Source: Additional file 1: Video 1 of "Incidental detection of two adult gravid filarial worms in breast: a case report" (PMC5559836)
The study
The authors describe a 35-year-old woman in India with a 1 × 1 cm lump in the left breast. They sampled it by fine-needle aspiration (23-gauge needles) and examined the aspirate as a wet mount, as stained smears and as a cell block. Thread-like adult filarial worms (Wuchereria bancrofti by the authors' diagnosis), a few centimetres long, came out with the fluid.

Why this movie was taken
It records the fresh worm material under the microscope. The material was mounted in normal saline on a plain slide, and a worm was given a nick in what the paper calls the intestinal region. The view is a single transmitted-light panel; no fluorescent marker is used and no stain is mentioned for the wet mount, so colours are not specific labels. Magnification and field appear to differ between the first and last frames. No clock or scale bar is visible in those frames, and frame interval is not stated. It is unclear whether the nick itself is filmed, or whether one or two worms are in view.

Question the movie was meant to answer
What can be seen of the worm's body and contents in the fresh mount, and does anything change at the opened region over time?

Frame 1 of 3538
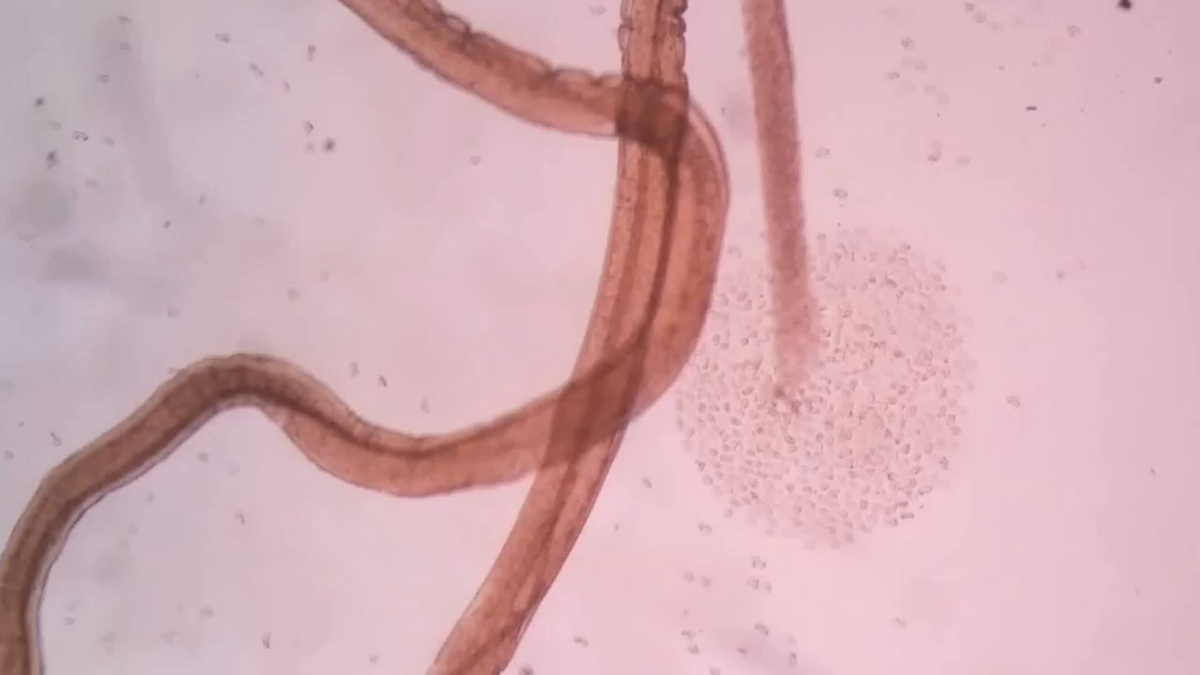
The system is an adult filarial worm, a nematode built as a tube within a tube. A tough cuticle, thin hypodermis and longitudinal muscles enclose a pressurised fluid cavity that holds the slender intestine and long reproductive tubes. Muscle pulling against this pressure bends the body, and in females of known filariae the paired uteri fill most of it, carrying embryos from ova to microfilariae. A nick should therefore let internal pressure drive fluid and organs out, testing what the worm contains and whether its tissues still move.

The body wall is still largely intact and translucent here, with smooth edges and darker tubes running lengthwise inside the crossing loops; shape alone does not say which is gut and which is reproductive tract. Near the top the wall is puckered, probably from local contraction or lost turgor.

Beside the loops, a narrower, granular tube without an obvious cuticle ends in a round cloud of hundreds of small, separate bodies. The cloud centres on its tip, so the tube is probably an extruded organ that has emptied there, most likely a uterus or ovary shedding ova or early embryos. Sperm-line cells or host blood cells remain possible without a scale. No coiled microfilariae can be recognised, and one frame cannot show whether release continues or the worm is alive.

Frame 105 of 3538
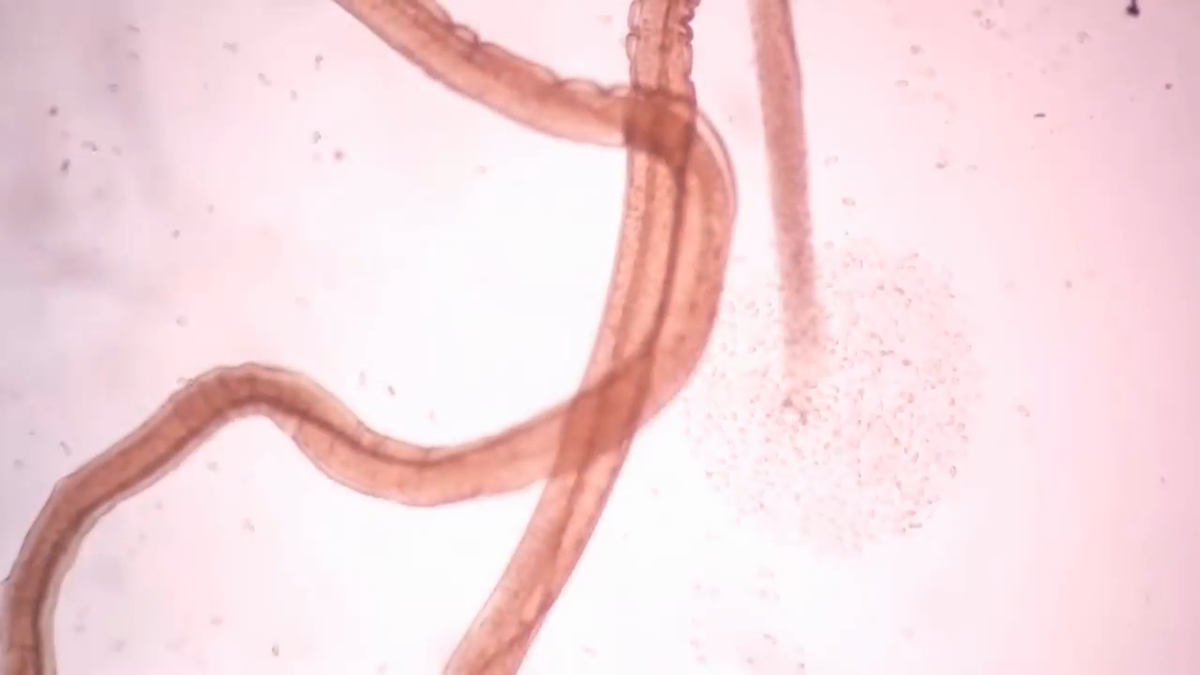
The worm stays still over this interval, and the spilled organ shows no measurable further emptying. The body loops keep the same bends and crossings, the inner tubes keep their course, and the puckers near the upper crossing stay at the same points on the wall. A travelling muscle wave would have moved them, so they are more likely fixed wrinkles from lost turgor or a sustained local contraction. Living adult filariae often coil and writhe, but a short still spell in a damaged worm in saline does not prove death.

The cloud keeps its diameter around the open tip, and its bodies do not visibly stream outward, so the pressure that drove them out has probably largely dissipated. They may have settled on the glass or be held in viscous fluid. Their sparser look comes with brighter illumination, not dispersal. No wriggling microfilariae appear, which leaves ova or early embryos plausible but unproven.

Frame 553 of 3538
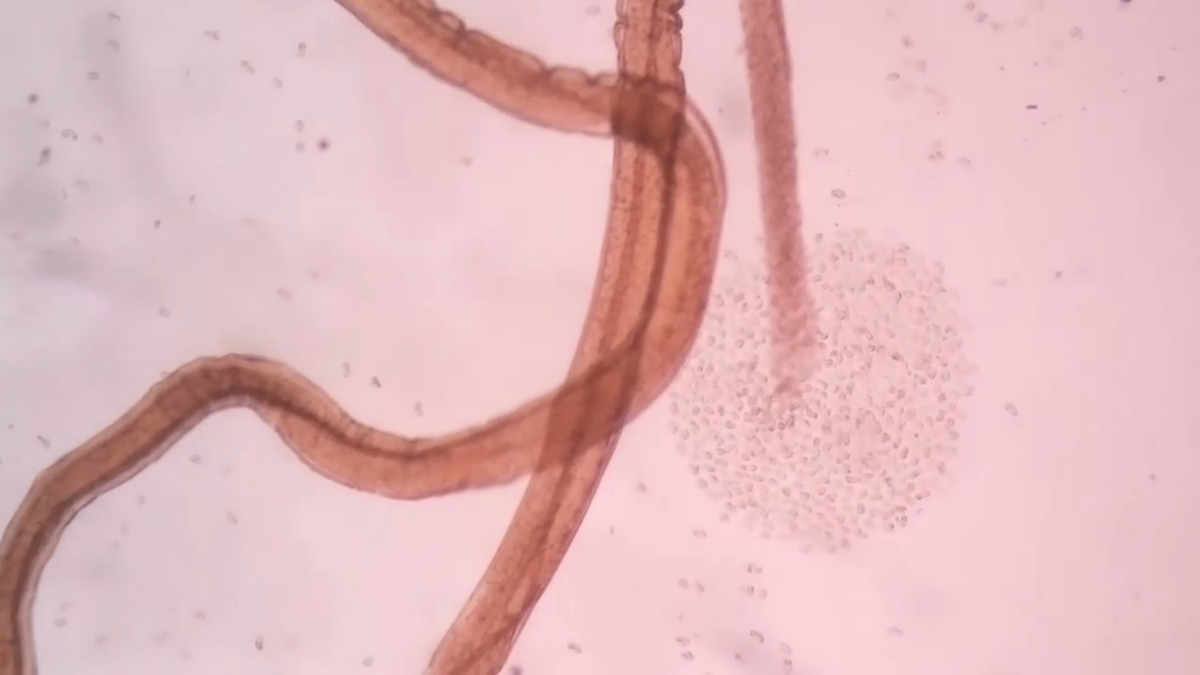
The worm shows no active movement, and the opened tube adds nothing measurable to its cloud. Body loops, inner tubes and the puckers near the upper crossing shift only together with the field, so they keep their relative positions. The persistent puckers favour fixed wrinkles or sustained contraction over muscle waves, though a still worm is not necessarily a dead one. Only the tube's last, frayed stretch seems to creep toward its tip, by about half a body length, while the tube higher up and the cloud stay put; it may be sagging, stretching or barely seeping.

With less glare, the spilled material resolves into closely packed, fairly uniform oval bodies with distinct outlines, confirming that their earlier sparseness was optical. They are roughly one-eighth as wide as the worm. Adult female *W. bancrofti* are known to be about 0.2–0.3 mm thick, so in a female the bodies would measure some 25–40 µm, nearer ova or early embryos than red cells. In a thinner male, sperm-line cells remain possible. The cloud's steady rim suggests settled or viscously held contents. No coiled or wriggling microfilariae are evident.

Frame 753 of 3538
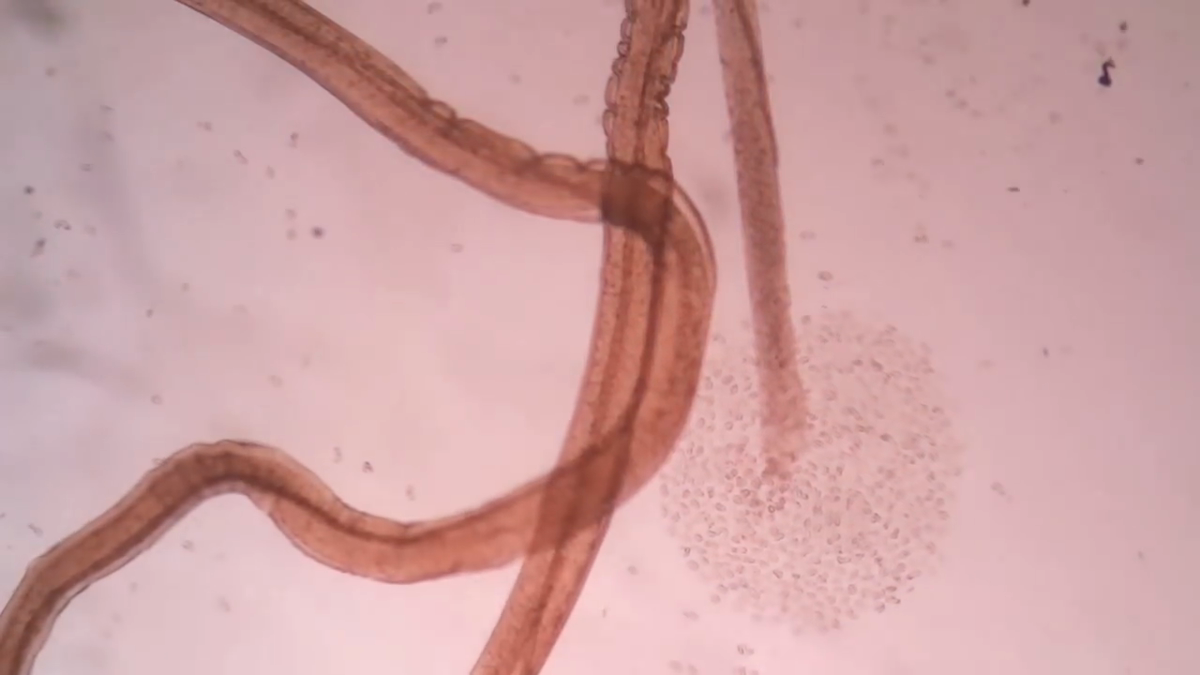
The worm remains inactive, and its opened tube shows no further discharge. The loops, inner tubes and spilled cloud shift together as the field moves, keeping their spacing, so this is no sign of muscle activity.

The newly exposed stretch above the crossing shows that the body wall is scalloped along both margins, over a longer length than was visible before. Puckering on both sides is hard to explain by bending alone, which would compress mainly the inner side. It better fits a wall that has buckled as turgor fell or as the longitudinal muscles shortened; these frames cannot separate the two.

A brief refocus sharpens the tube's edge and its densely granular interior while the cloud blurs, so much of the tube lies at a different depth from the spilled bodies. This supports, without proving, an organ still packed with material whose released contents have settled into another layer. No microfilariae are recognisable inside or outside it.

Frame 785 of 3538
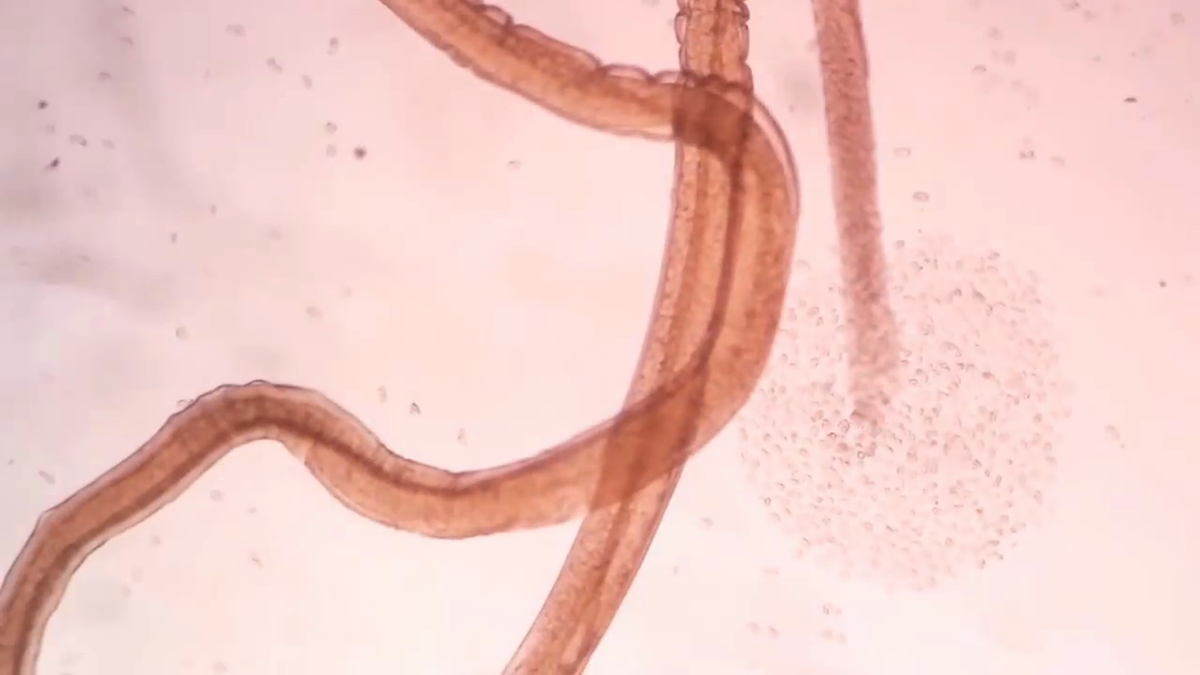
The worm and its spilled contents stay inert over this short interval. The loops, puckers, tube tip and cloud all enlarge together by roughly a tenth as the view shifts and magnifies, so the cloud's larger outline is not new discharge. Scattered particles in the saline beyond the cloud also keep their spacing to one another and to its rim. No detectable current leaves the opened tube, which agrees with its driving pressure having largely dissipated.

The tube's end is clearer here: a coarsely mottled interior loses its crisp border near the tip and grades into separate oval bodies much like those in the cloud. The tube is only about four or five bodies wide, so it is probably a thin-walled organ still packed with the same material, as expected of an ovary or uterus holding ova or early embryos. This makes a gut less likely, although a sperm-filled male tract is not excluded. No wriggling microfilariae appear, and stillness alone cannot establish that the worm is dead.

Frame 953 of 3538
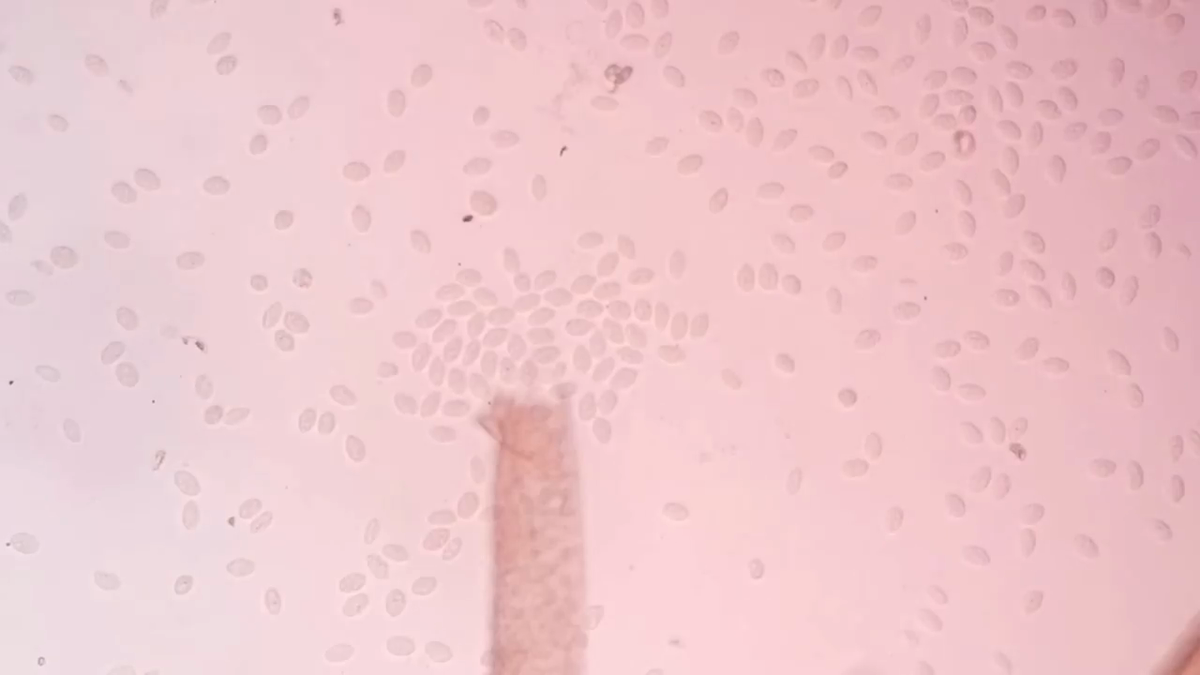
The worm and spill stay still until the view cuts to an open tube end in another field or magnification, so the wider scatter of bodies cannot be read as a fresh burst. This end is blunt, with a small torn flap, whereas the earlier tip was frayed; it may be another break or a second tube. Its mottled contents, thin edge and width of about four to five bodies match the earlier organ.

The released bodies are now clear: separate, smooth, pale ovals, some tapered at one or both ends, with mostly even interiors and no visible tails. Dozens crowd around the mouth and many more lie singly, as expected if a packed tube emptied when torn. Their uniform shape favours ova from a female's ovary or uterus and weakens the sperm-line alternative. No coiled embryo shows inside them, so they are probably unfertilised or at an early stage, though internal detail is limited. Whether release continues here cannot be judged from this single view.

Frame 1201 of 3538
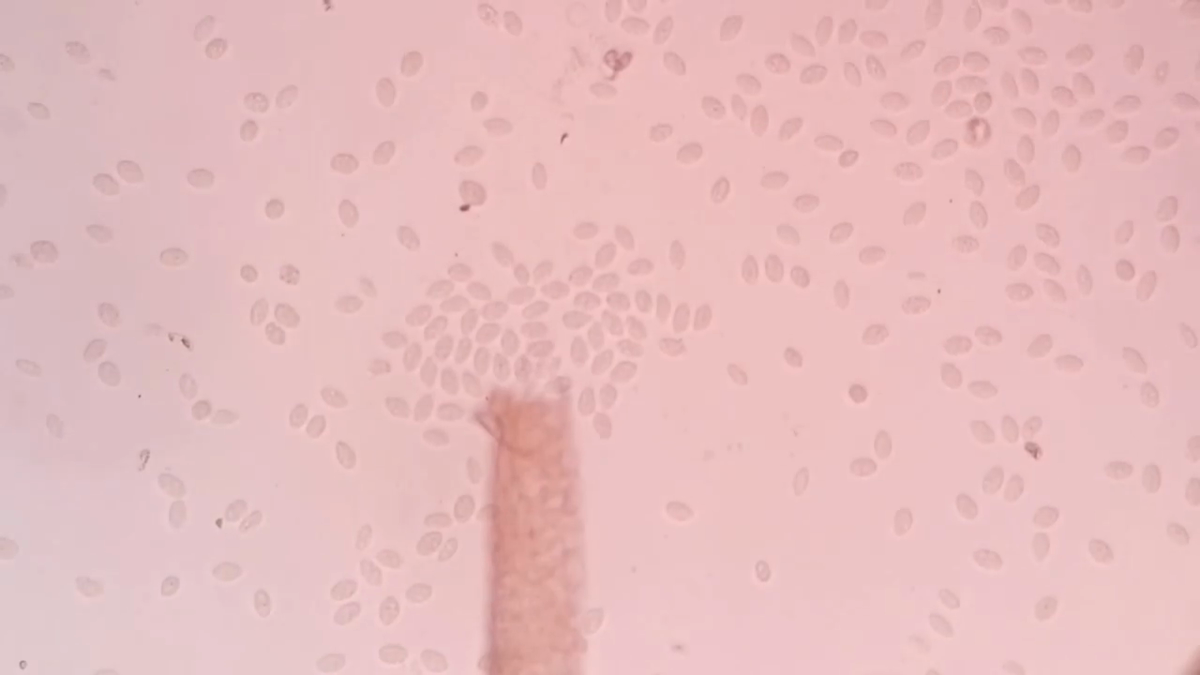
The opened tube releases nothing measurable, and the shed bodies lie still. The cluster at the mouth keeps its arrangement, and even isolated pairs beyond it keep their contacts and orientation. The field spreads slightly and evenly in all directions, as refocusing would produce, so no current leaves the tube. The bodies have probably settled on the glass after the internal pressure was spent. None visibly swims, swells or bursts, so they appear passive and hold their shape in saline.

As focus passes through them, many ovals show fine, irregular granules, correcting my earlier reading of mostly even interiors. The grains could be yolk or other cytoplasmic inclusions, or boundaries between early embryonic cells; this resolution cannot tell. No coiled larva appears, which still favours ova or early embryos. A few rounder, darker bodies may be ova seen end-on, degenerating ova or host cells. The tube remains densely mottled, so it has emptied only partly.

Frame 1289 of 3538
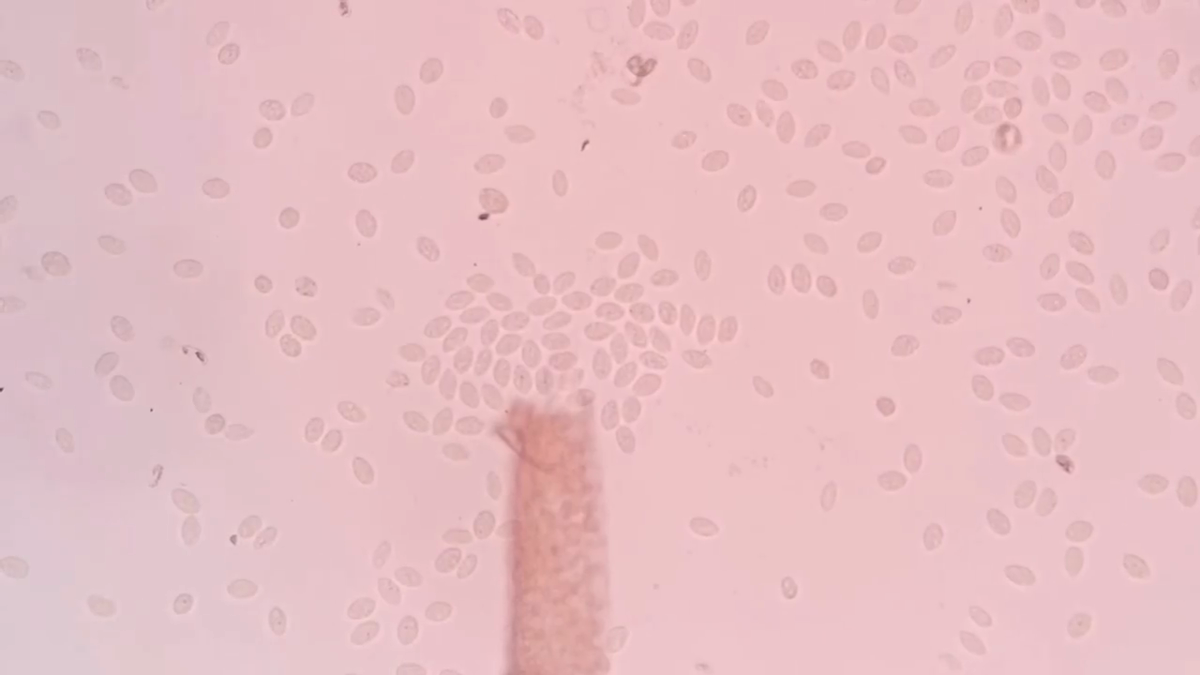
The shed bodies stay passive and the tube empties no further: the cluster at the mouth, the isolated pairs and even the triplets keep their contacts and orientation while the whole field drifts together.

A brief refocus onto the tube makes its structure clearer. Its wall is a thin, sharp line, folded into a torn flap at one corner, and a fine strand, probably a shred of wall, projects from the mouth over the cluster. This fits a delicate sheath that tore, rather than a thick, muscular body wall. Just inside, rounded units crowd against one another, roughly the size of the shed ovals. They are probably the same bodies, pressed together and taking their free oval shape once released, which strengthens the case for an ovary or uterus still loaded with ova or early embryos.

The shed bodies blur as the tube sharpens, so they lie in another layer, probably settled on the glass. No coiled larva is recognisable.

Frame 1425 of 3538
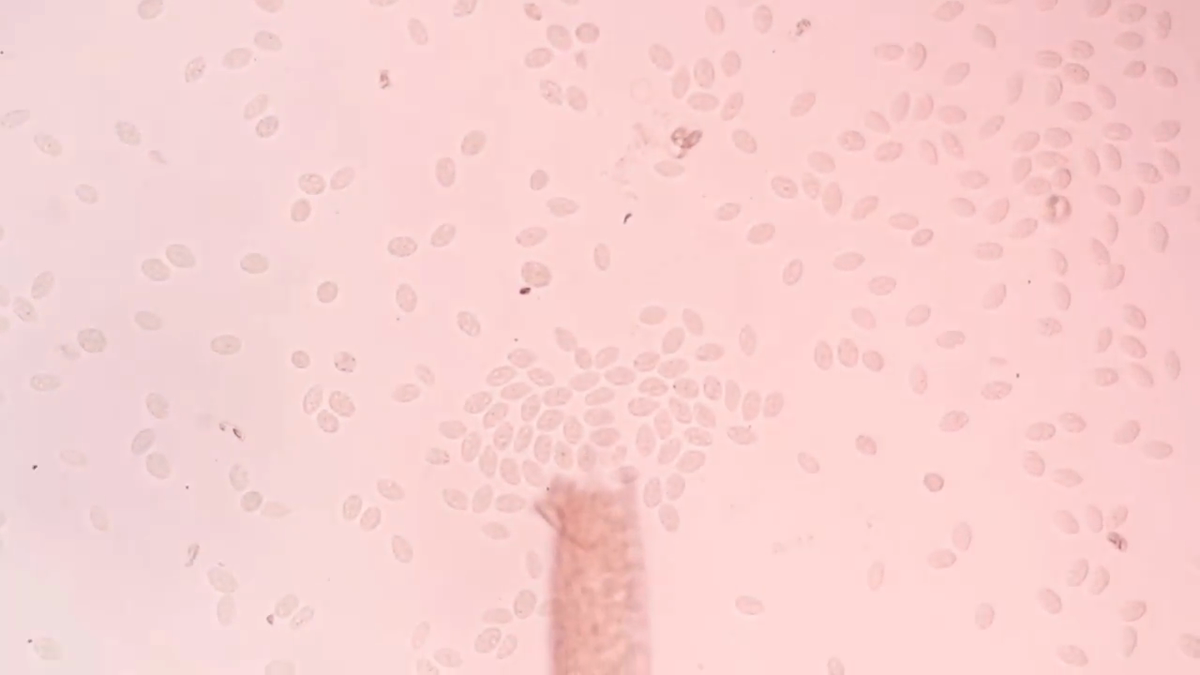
The shed bodies stay passive and the torn tube discharges nothing more. The cluster at the mouth, the triplet and the touching pairs keep their arrangement while the whole field drifts, and the torn flap stays folded at the same corner. With the driving pressure probably spent, nothing visible is pushing the remaining contents out.

As the lighting briefly becomes oblique, the ovals appear as smooth, plump bodies, all shaded on the same side. The shading reports refractive-index gradients rather than true height, but it suggests intact contents optically denser than saline, not empty membranes. None shows the thick, double-contoured shell typical of many gut nematode eggs. In filariae the egg envelope is known to be thin and flexible, and in *W. bancrofti* it stretches into the microfilaria's sheath, so thin-walled ova or early embryos still fit best.

A coarsely speckled, rounder body beside the triplet neither swells nor bursts; it may be a degenerating ovum or a host cell. No coiled larva is recognisable.

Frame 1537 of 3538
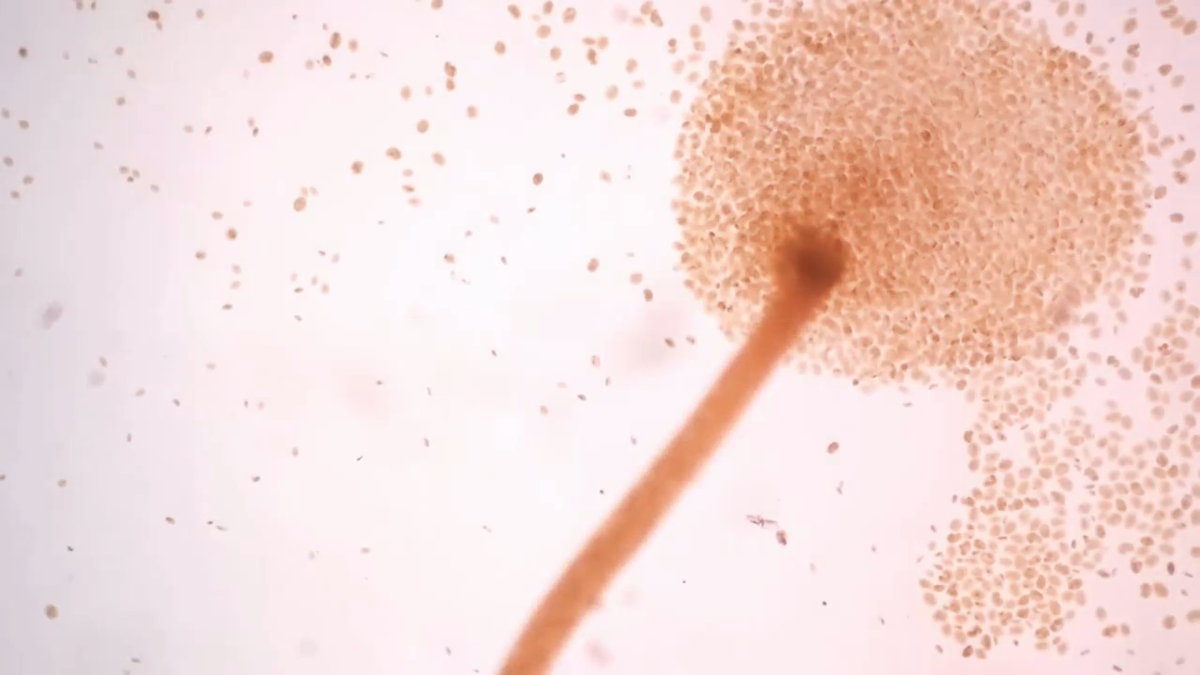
This tube end has shed far more than the torn end in the last view: well over a thousand bodies form a dense round cloud at its tip. The view passed through a change of optics to lower magnification, and the worm may have been cut or moved in between, so this is either a new break or the same tube after further release. The discharge itself was not seen.

The tube is still about four to five bodies wide and densely filled, matching the earlier organ, so ovary or uterus remains the best reading. The tight, nearly circular rim suggests bodies were pushed out quickly and spread evenly from the mouth before saline could disperse them. A looser trail beside the cloud may be an earlier pulse or material carried off by a current. The dark, blurred tip probably marks bodies piled up at the mouth or a tube end tilted along the light path.

My earlier idea that driving pressure was spent may not hold for this end; one view cannot show whether release continues.

